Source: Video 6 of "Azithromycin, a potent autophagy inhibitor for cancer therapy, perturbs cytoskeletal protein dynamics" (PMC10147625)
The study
The authors look for the proteins that the antibiotic azithromycin binds in human cancer cells, and test how it affects autophagy, lysosomes and the cytoskeleton. Keratin-18 (KRT18), an intermediate filament protein, and tubulin are among the proteins they study.

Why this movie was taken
It is one of a set of three used to examine how keratin filaments relate to microtubules. A549 human lung cancer cells expressing GFP-tagged KRT18 (shown in white on black) were treated with paclitaxel (PTX), a drug that stabilises microtubules; the companion movies show DMSO control and vinorelbine. The PTX dose is not stated for this movie. Single-panel confocal time-lapse, started 24 h after PTX treatment, one image every 5 min for 3 h. The printed clock runs from 0.0 to 180.0 min. Microtubules are not labelled. The coloured bar at the left edge is not explained, and no scale is given. The file was matched by its caption, file order and timing.

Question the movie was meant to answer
How do the GFP-KRT18 filaments behave over 3 h in cells treated with paclitaxel?

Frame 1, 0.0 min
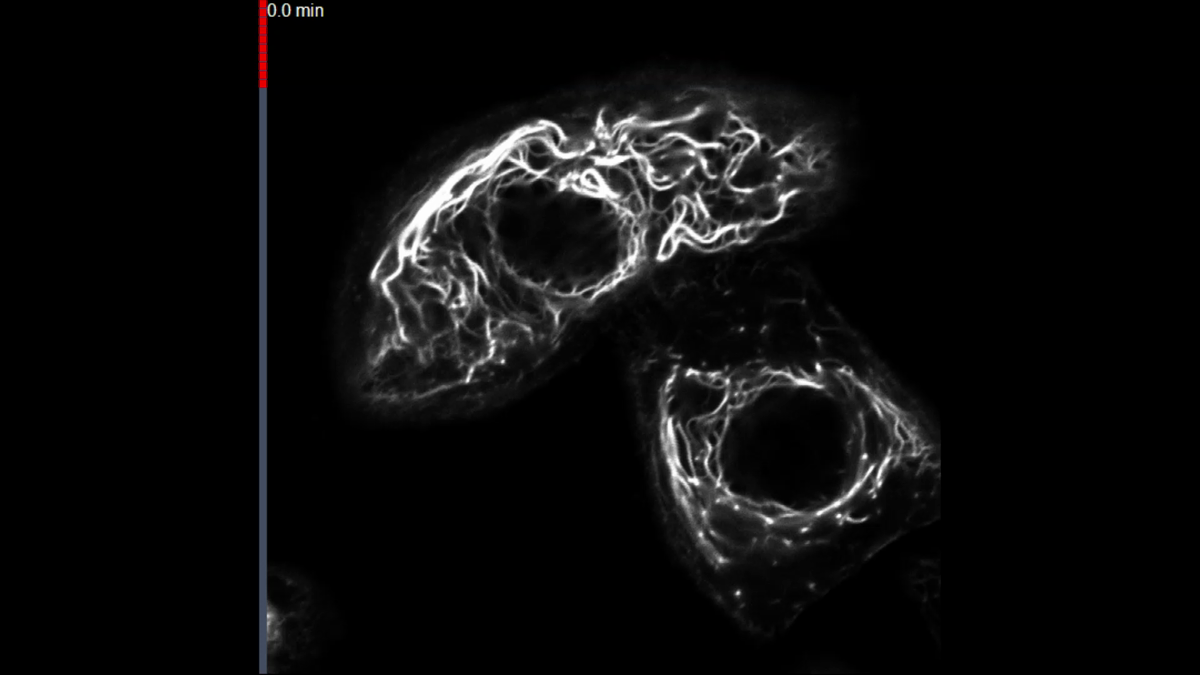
These A549 lung epithelial cells carry a keratin network, which GFP-KRT18 reports. Keratin-18 pairs with a type II partner, mainly keratin-8, to form flexible, non-polar filaments that bundle, brace the cytoplasm and cage the nucleus. In other epithelial cells, short precursors form near the cell edge, drift inward with actin flow, join the network and partly disassemble near the nucleus, while microtubules and their motors help transport and spread the filaments. Paclitaxel locks microtubules into stable, often bundled polymer, so the movie asks how keratin behaves when its microtubule partner persists but loses its normal dynamics.

After 24 h in drug, both main cells keep an extensive polymerised network, so paclitaxel has not dissolved their keratin. Filaments encircle the dark, keratin-free nucleus in each. The elongated cell has gathered keratin into a thick cable along one flank, with wavy, looped bundles beside the nucleus and through one arm; their slack curves suggest they are not under uniform tension. Its neighbour concentrates filaments around the nucleus and along its sides, leaving mostly short pieces and dots in its outer cytoplasm, possibly precursors, fragments or filaments crossing the optical section. Without labelled microtubules or a pre-drug frame, I cannot attribute this arrangement to paclitaxel.

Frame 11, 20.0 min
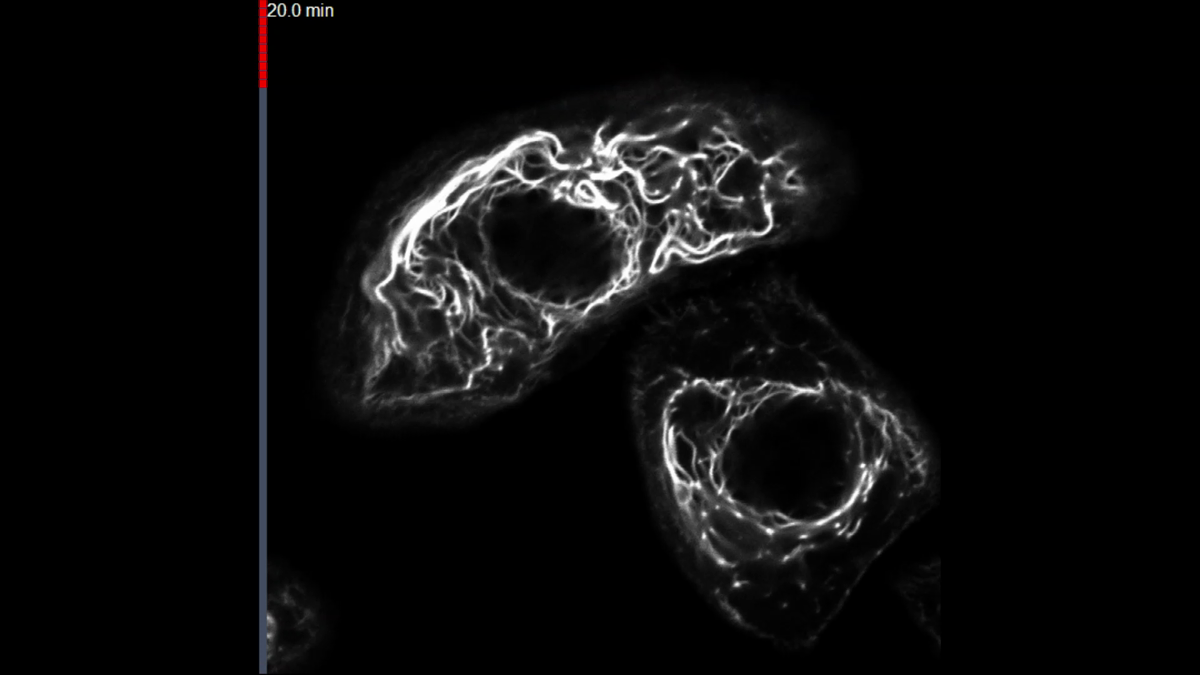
The elongated cell is remodelling its keratin mostly by bending and drawing in existing bundles, without taking the network apart. In its arm, the long bundle along the side facing the neighbour folds progressively into a sharp corner as its outer end moves toward the cell body, while the looped bundles nearer the nucleus largely keep their form. Such local bending suggests uneven forces on a cross-linked network, probably actomyosin contraction or motor pulling, although a change in the cell's own shape could do the same. Some thinner stretches of the arm look more beaded, which could be early fragmentation or filaments leaving the optical plane.

The neighbour is letting go of the elongated cell. Its broad, keratin-poor front lies against that cell at first; a gap opens by 10 min and widens, leaving a spiky margin and contact near one corner, probably as adhesion weakens and the edge contracts. Behind it the nuclear cage holds, and a pair of keratin dots creeps only slightly toward the network, which fits slow inward drift better than rapid transport along microtubules. This movie alone cannot say whether such motion is slower than normal.

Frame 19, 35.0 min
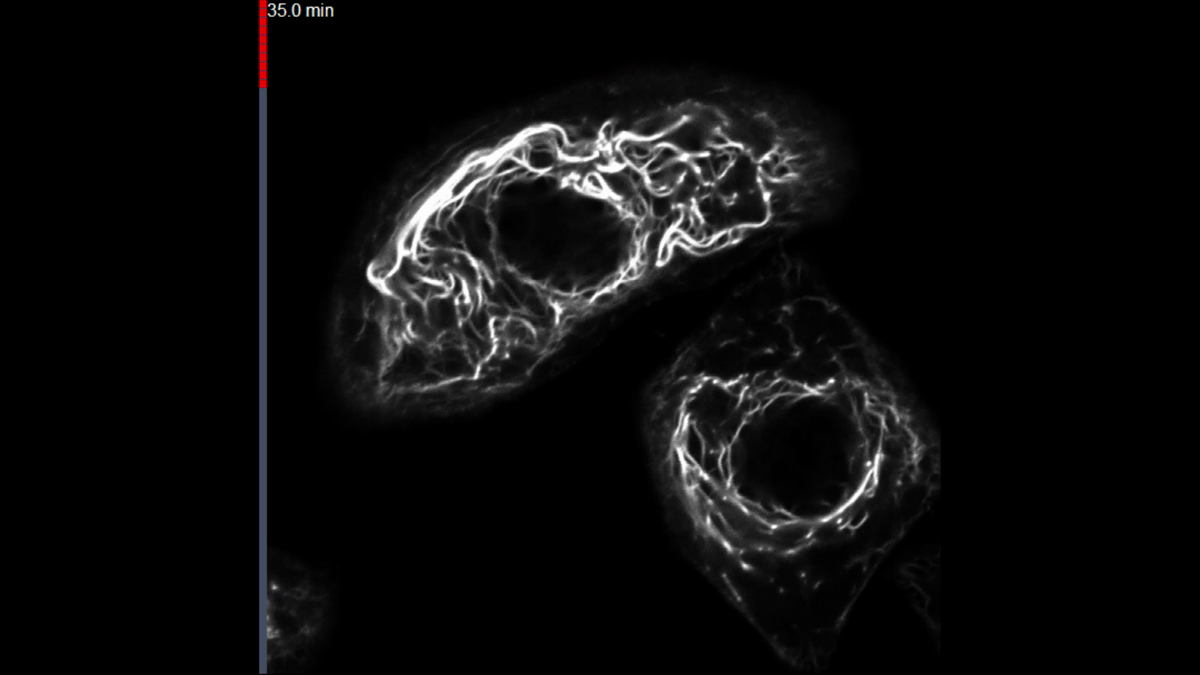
The elongated cell is now buckling its thick flank cable, probably because the bundle is being compressed along its length. A gentle bend near the end away from the arm sharpens progressively into a bright hook that juts outward relative to the nucleus, while most of the cable keeps its course. The arm's earlier corner changes little, so deformation has shifted to another site. A curved bundle inside the arm loses continuity and leaves separate pieces, which could be local breakage or disassembly, or filaments leaving the focal plane.

The neighbour goes on withdrawing its facing edge, and the corner that stays attached becomes a point joined to the elongated cell by a thin strand at 25 min, so this point is a remnant of contact and not a new protrusion. Its opposite end lengthens into a tapered tail. Fine, branched keratin threads become visible in the pointed side, perhaps aligned by tension toward the attachment, or entering the optical section, while the nuclear cage stays intact. Paclitaxel has evidently not prevented cell-shape change or keratin rearrangement.

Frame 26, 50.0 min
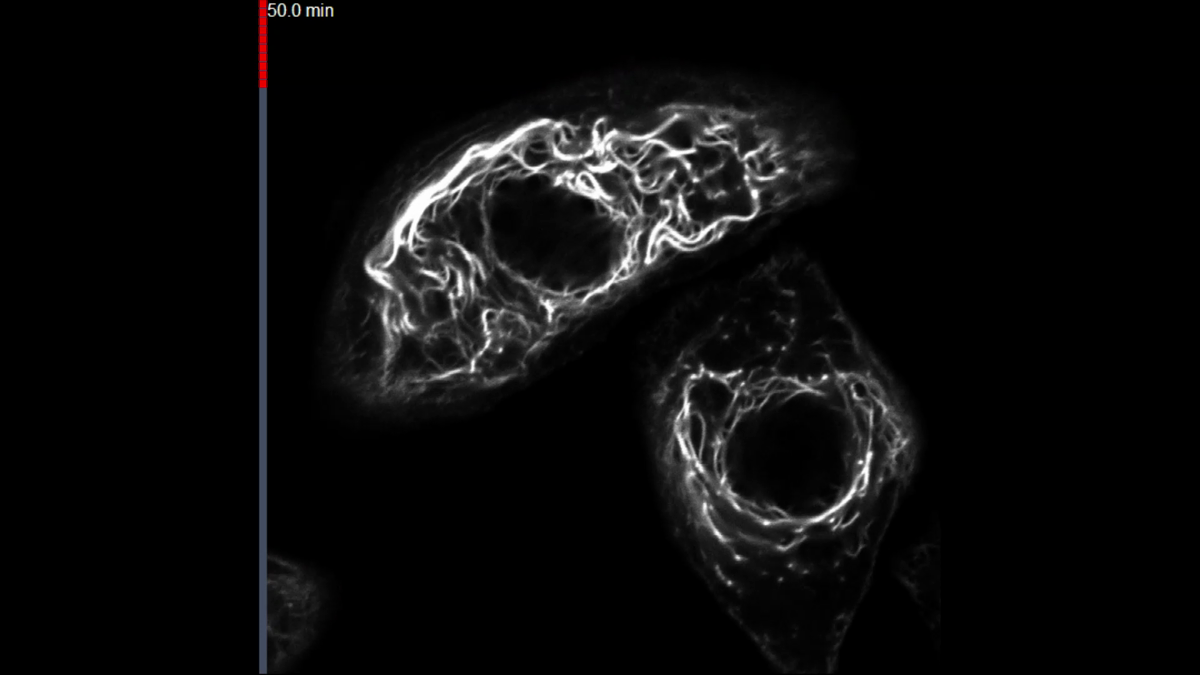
The neighbour is pulling in one side while spreading another, and its large perinuclear network stays assembled. Its flank farther from the elongated cell retracts, crowding the side filaments into a tighter mesh, probably through actomyosin contraction or loss of adhesion there. From about 45 min, a thin, ruffled, keratin-poor lamella spreads from the shoulder facing the elongated cell, into the space it had vacated, and the tail lengthens past the edge of the field. The membrane edge thus advances ahead of the keratin bundles, as expected if actin drives it. The nuclear cage holds throughout, as expected of a cross-linked, flexible network. In the pointed side, the fine branched threads give way to dots and short pieces within about 10 min, through local fragmentation or filaments leaving the focal plane.

The elongated cell mostly keeps its buckled architecture. The hook persists, so it is a lasting bend, while the arm's corner draws only slightly inward. The flank cable's rounded end nearest the arm frays into smaller curls, suggesting local unbundling. A thin bundle emerges along the arm's outer margin, either newly gathered or entering focus. Thick bundles thus outlast peripheral threads in these paclitaxel-treated cells.

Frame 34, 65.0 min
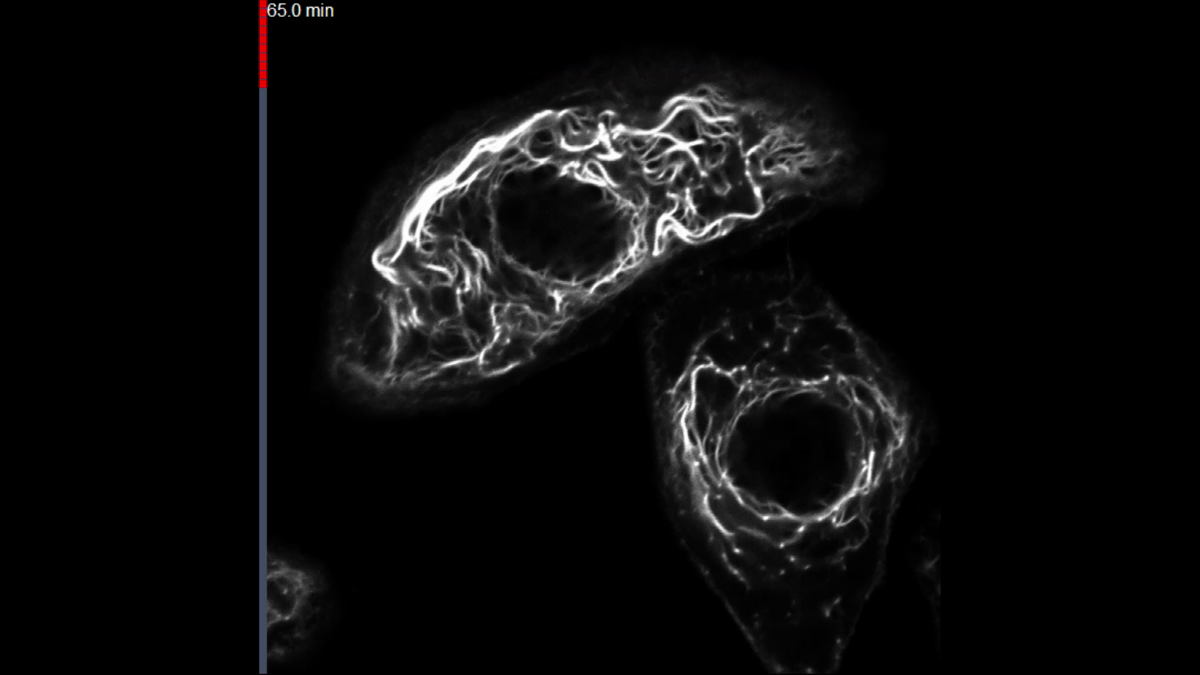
The elongated cell's keratin is buckling outward in its arm while new detail fans toward the arm's tip. The thin bundle on the arm's outer margin thickens and bows step by step into a multi-stranded arch, so it was a lasting structure, gathered from neighbouring filaments or brought into focus. Beyond the corner, short pieces give way to a brush of splayed filaments, through spreading, assembly or a focal change. The corner sits only about 2% closer to the nucleus than at 50 min, so shortening of the arm as a whole can explain little of the arch; more local compression probably bends it.

The neighbour widens its thin, keratin-poor lamella until its rounded front again approaches the elongated cell, replacing the pointed edge. One thin, straight strand bridges the remaining gap, resembling a retraction fibre or persisting attachment. Fine branched threads reappear behind it, so their earlier loss need not have been permanent fragmentation, but the bundles stay around the nucleus and do not fill the lamella. Both peripheral and bundled keratin still rearrange within minutes in paclitaxel-treated cells.

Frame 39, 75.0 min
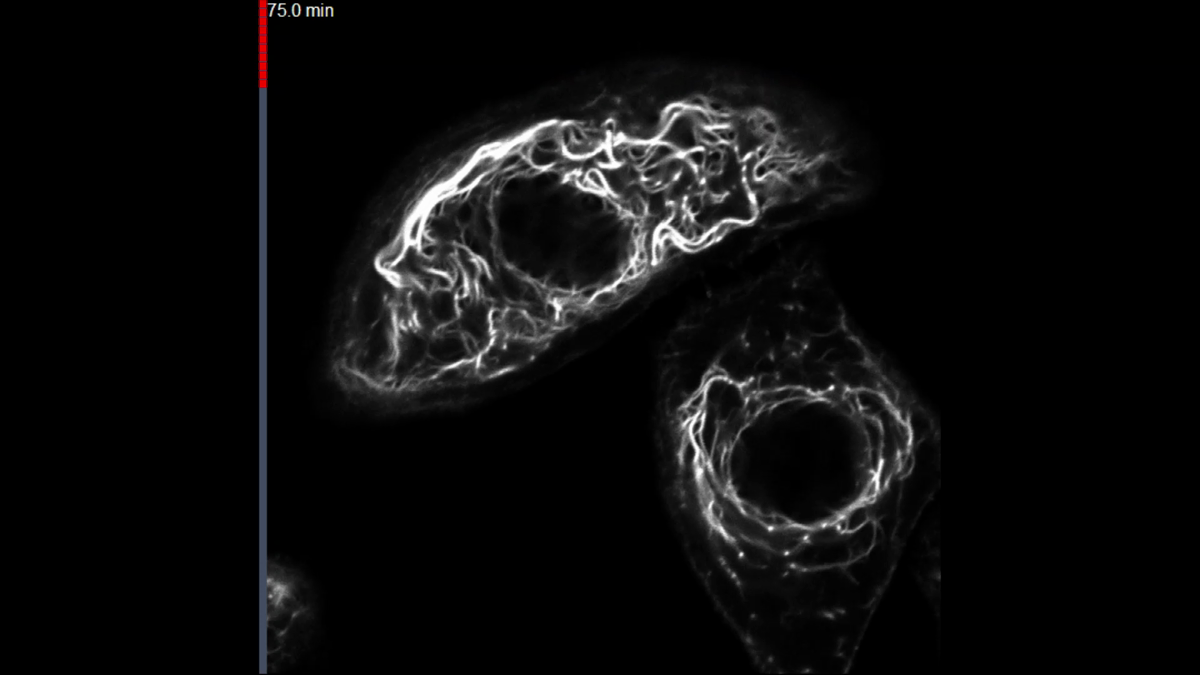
The neighbour is reorganising keratin on the tail side of its nucleus while keeping its cage. Short pieces and a small loop there give way over 10 min to a long, curved filament, and the bundle on the flank nearest the elongated cell separates into several parallel strands. End-to-end joining of pieces, known for keratin in other cells, could build the curve, but a filament sinking into the optical section would look similar. The lamella has begun to withdraw from the elongated cell: the single straight strand is lost, while several shorter ones now span the reopening gap, as retraction fibres would.

The elongated cell keeps its flank cable, hook and outer-margin arch, so these bends are stable. The hook and corner lie about 2% closer than at 65 min, modestly supporting compression along the cell. Inside the arm, crossed bundles lose their crossing and become curved and more broken, and the link beyond the corner looks beaded, suggesting local unbundling or fragmentation. Both cells shift in a broadly shared direction, so I do not read that as migration.

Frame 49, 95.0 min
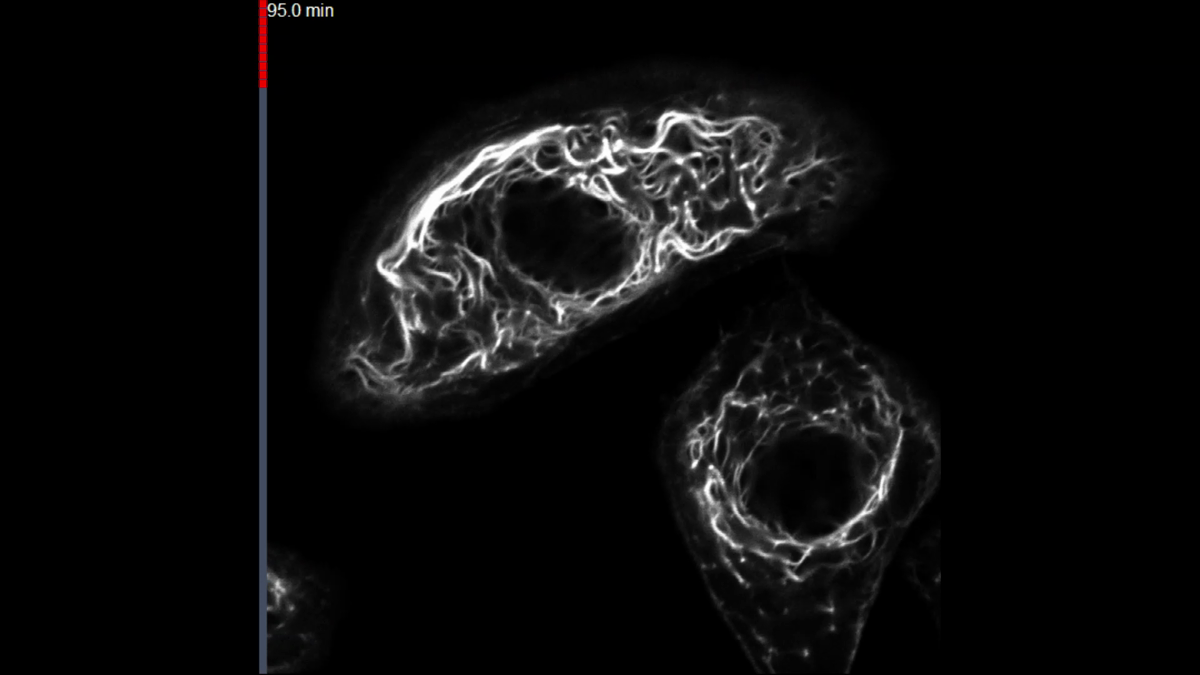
The neighbour is shifting keratin from ordered perinuclear bundles toward a more open mesh, while its thick side bundles persist. On the side facing the elongated cell, the smooth outer arcs become short, branched segments. The lamella there withdraws almost fully by 95 min, leaving thin strands across the gap and again a single point reaching the elongated cell, and fine threads multiply behind it. Bundles opening into thinner filaments, or local severing and rejoining, could produce the mesh; the optical section moving relative to the cell could contribute. The long curve on the tail side of the nucleus is lost as a distinct strand by 90 min, leaving kinked pieces closer to the cage, so any joining that built it was short-lived. On the flank that had retracted, a rounded lobe now bulges outward while the bundle inside it straightens, which suggests tension there.

The elongated cell keeps its hook, flank cable and nuclear cage. Its outer-margin arch extends toward the arm's tip, whereas the link beyond the corner thins and beads, and the brush separates into sparse threads. At the opposite end, marginal filaments fold into a sharp V. Paclitaxel-treated keratin thus stays locally plastic around lasting bundles.

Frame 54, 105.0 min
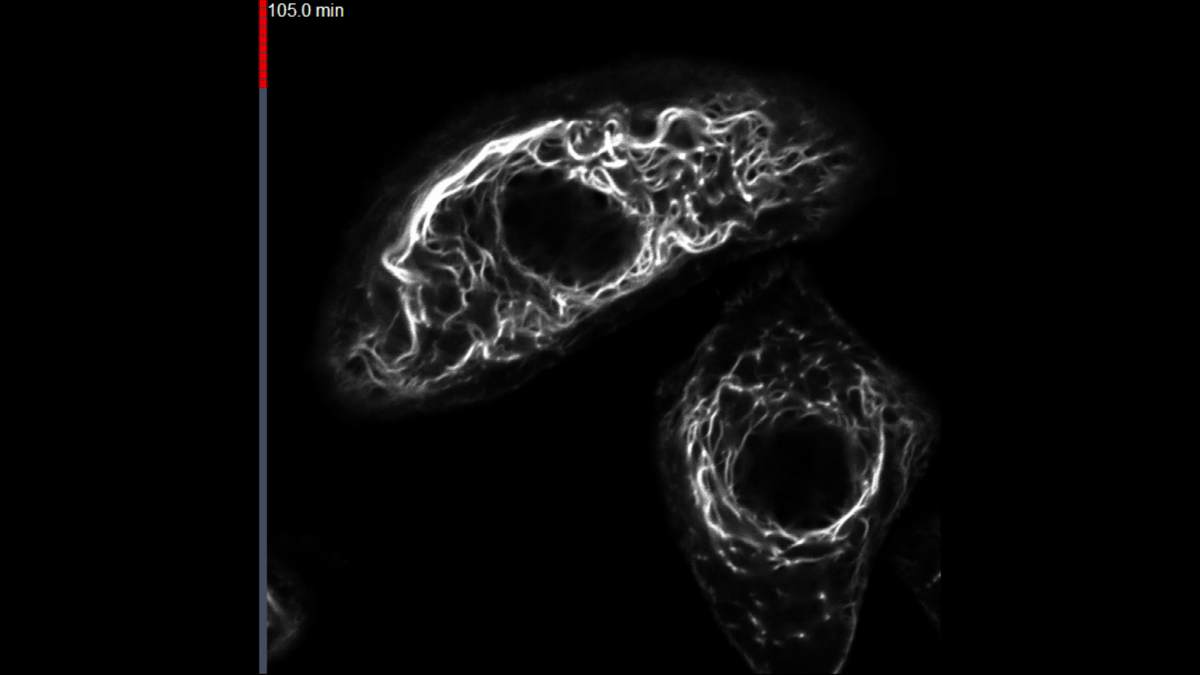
The elongated cell is releasing the long-lived corner in its arm. Its two bundles, still meeting there at 100 min, part by 105 min, and the marginal bundle now ends short of the corner in curled strands, suggesting detachment or severing, though a focal shift could hide the link. Beyond it, the brush thickens into connected filaments reaching toward the tip, and a fine mesh appears outside the arch. Between hook and nucleus, parallel bundles open into branches around rounded keratin-free gaps, perhaps pushed apart by organelles or vacuoles. The flank cable, hook and nuclear cage endure.

The neighbour shifts its nucleus and cage together away from the bulging flank, as a mechanically coupled unit would. Fine filaments fill that now-pointed lobe, while its inner bundle moves inward and curves around the nucleus, so the tension I inferred was not sustained. On the opposite flank, separate pieces give way to longer, more continuous strands, either joined or brought into the plane.

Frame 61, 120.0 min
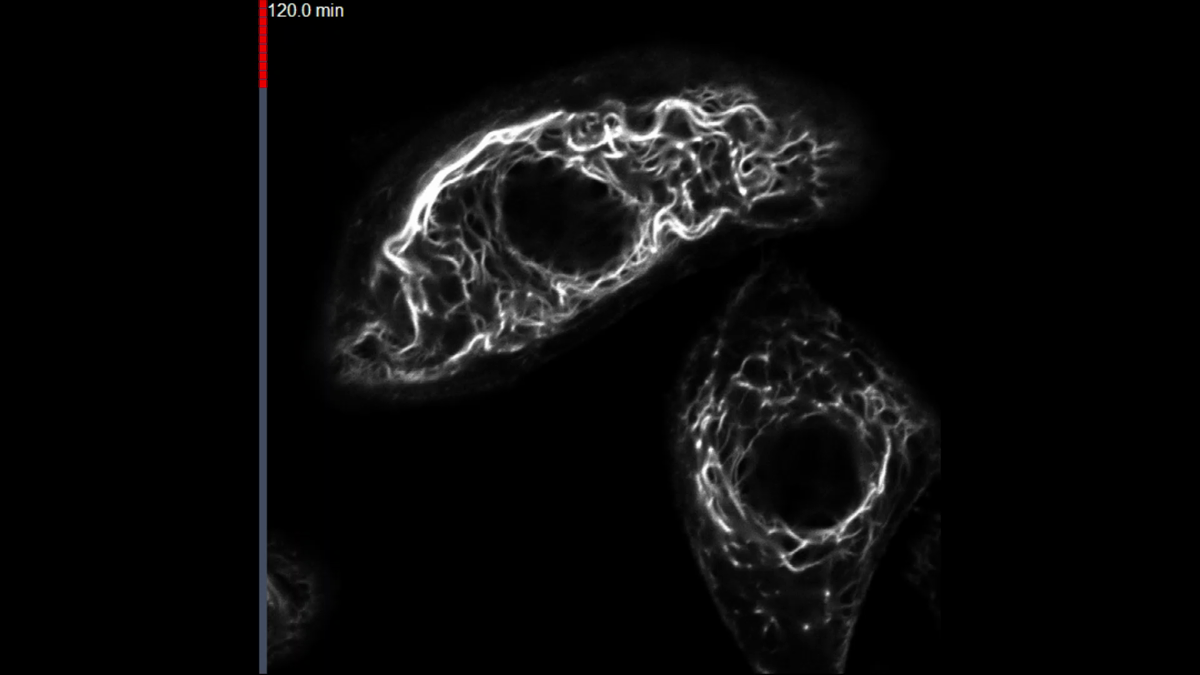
The elongated cell is rebuilding keratin at its two ends while its central architecture holds. In the arm's tip, a filament closes around an oval keratin-free space from 110 min onward, and the brush becomes branched, with short spurs pointing outward. Next to the released corner, strands curl into a rounded loop, as slack filaments might once an attachment is lost. At the opposite end, the wavy V-shaped folds give way to a small mesh around a gap. A looped bundle on the arm side of the nucleus opens into straighter, parallel strands by 115 min, probably through local stretching or unbundling, although a focal shift could contribute. Hook, flank cable and nuclear cage persist.

The neighbour draws in its flank nearest the elongated cell, where continuous bundles break up into short, thick segments and a small ring, suggesting compression or local severing. On the tail side of its nucleus, separate strands meet in a kinked, branched filament by 115 min, consistent with joining. Its nucleus and cage drift slightly back toward the bulging flank, so their earlier displacement was not lasting.

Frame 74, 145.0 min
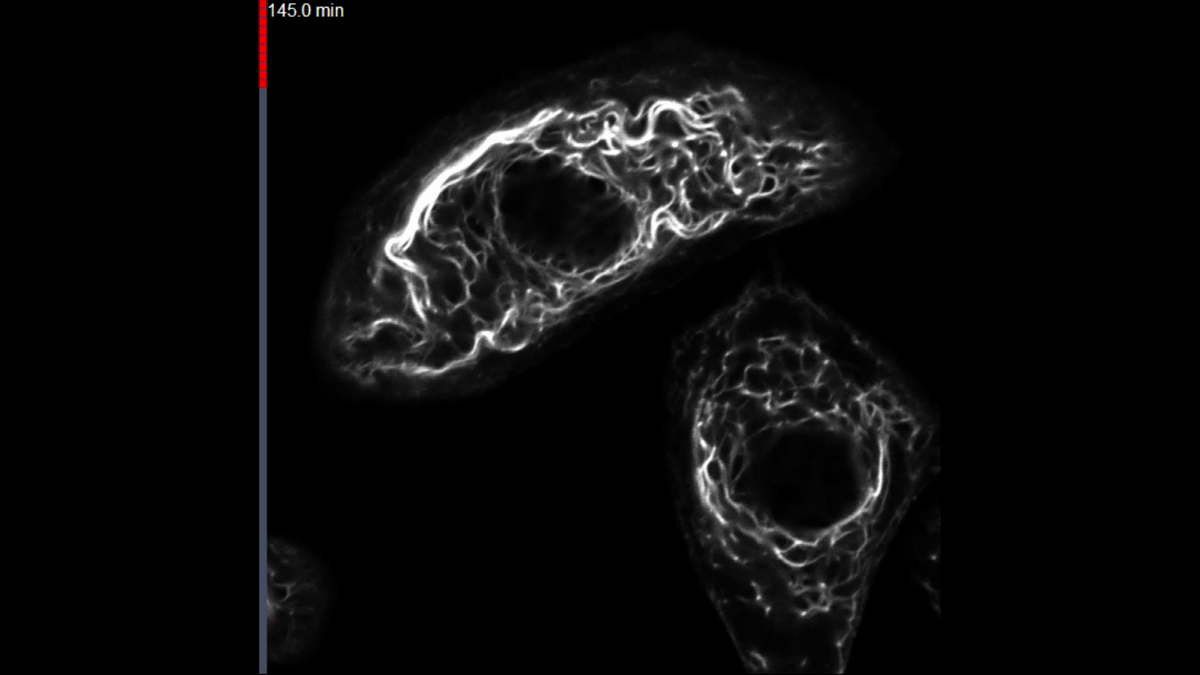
Both cells are now consolidating keratin locally while their main scaffolds hold, as expected if thick bundles turn over or move more slowly than thin filaments. In the neighbour, the kinked filament on the tail side of the nucleus smooths into nested arcs hugging the cage, and broken segments on the flank nearest the elongated cell become more continuous bundles by 145 min. The earlier breakup there was therefore reversible. Between nucleus and pointed side, short branches become a more connected polygonal mesh, and scattered dots in the tail give way to a small branched cluster. Joining of short filaments could explain all of this, though a focal shift could mimic it.

The elongated cell bends its marginal bundle, at the end away from the arm, into a wave with a rounded loop, probably by compression. The nearby mesh opens beneath an arched filament, while the oval space in the arm's tip is replaced by more parallel strands pointing outward. Hook, flank cable and nuclear cage barely change, so remodelling is concentrated at the cell's ends.

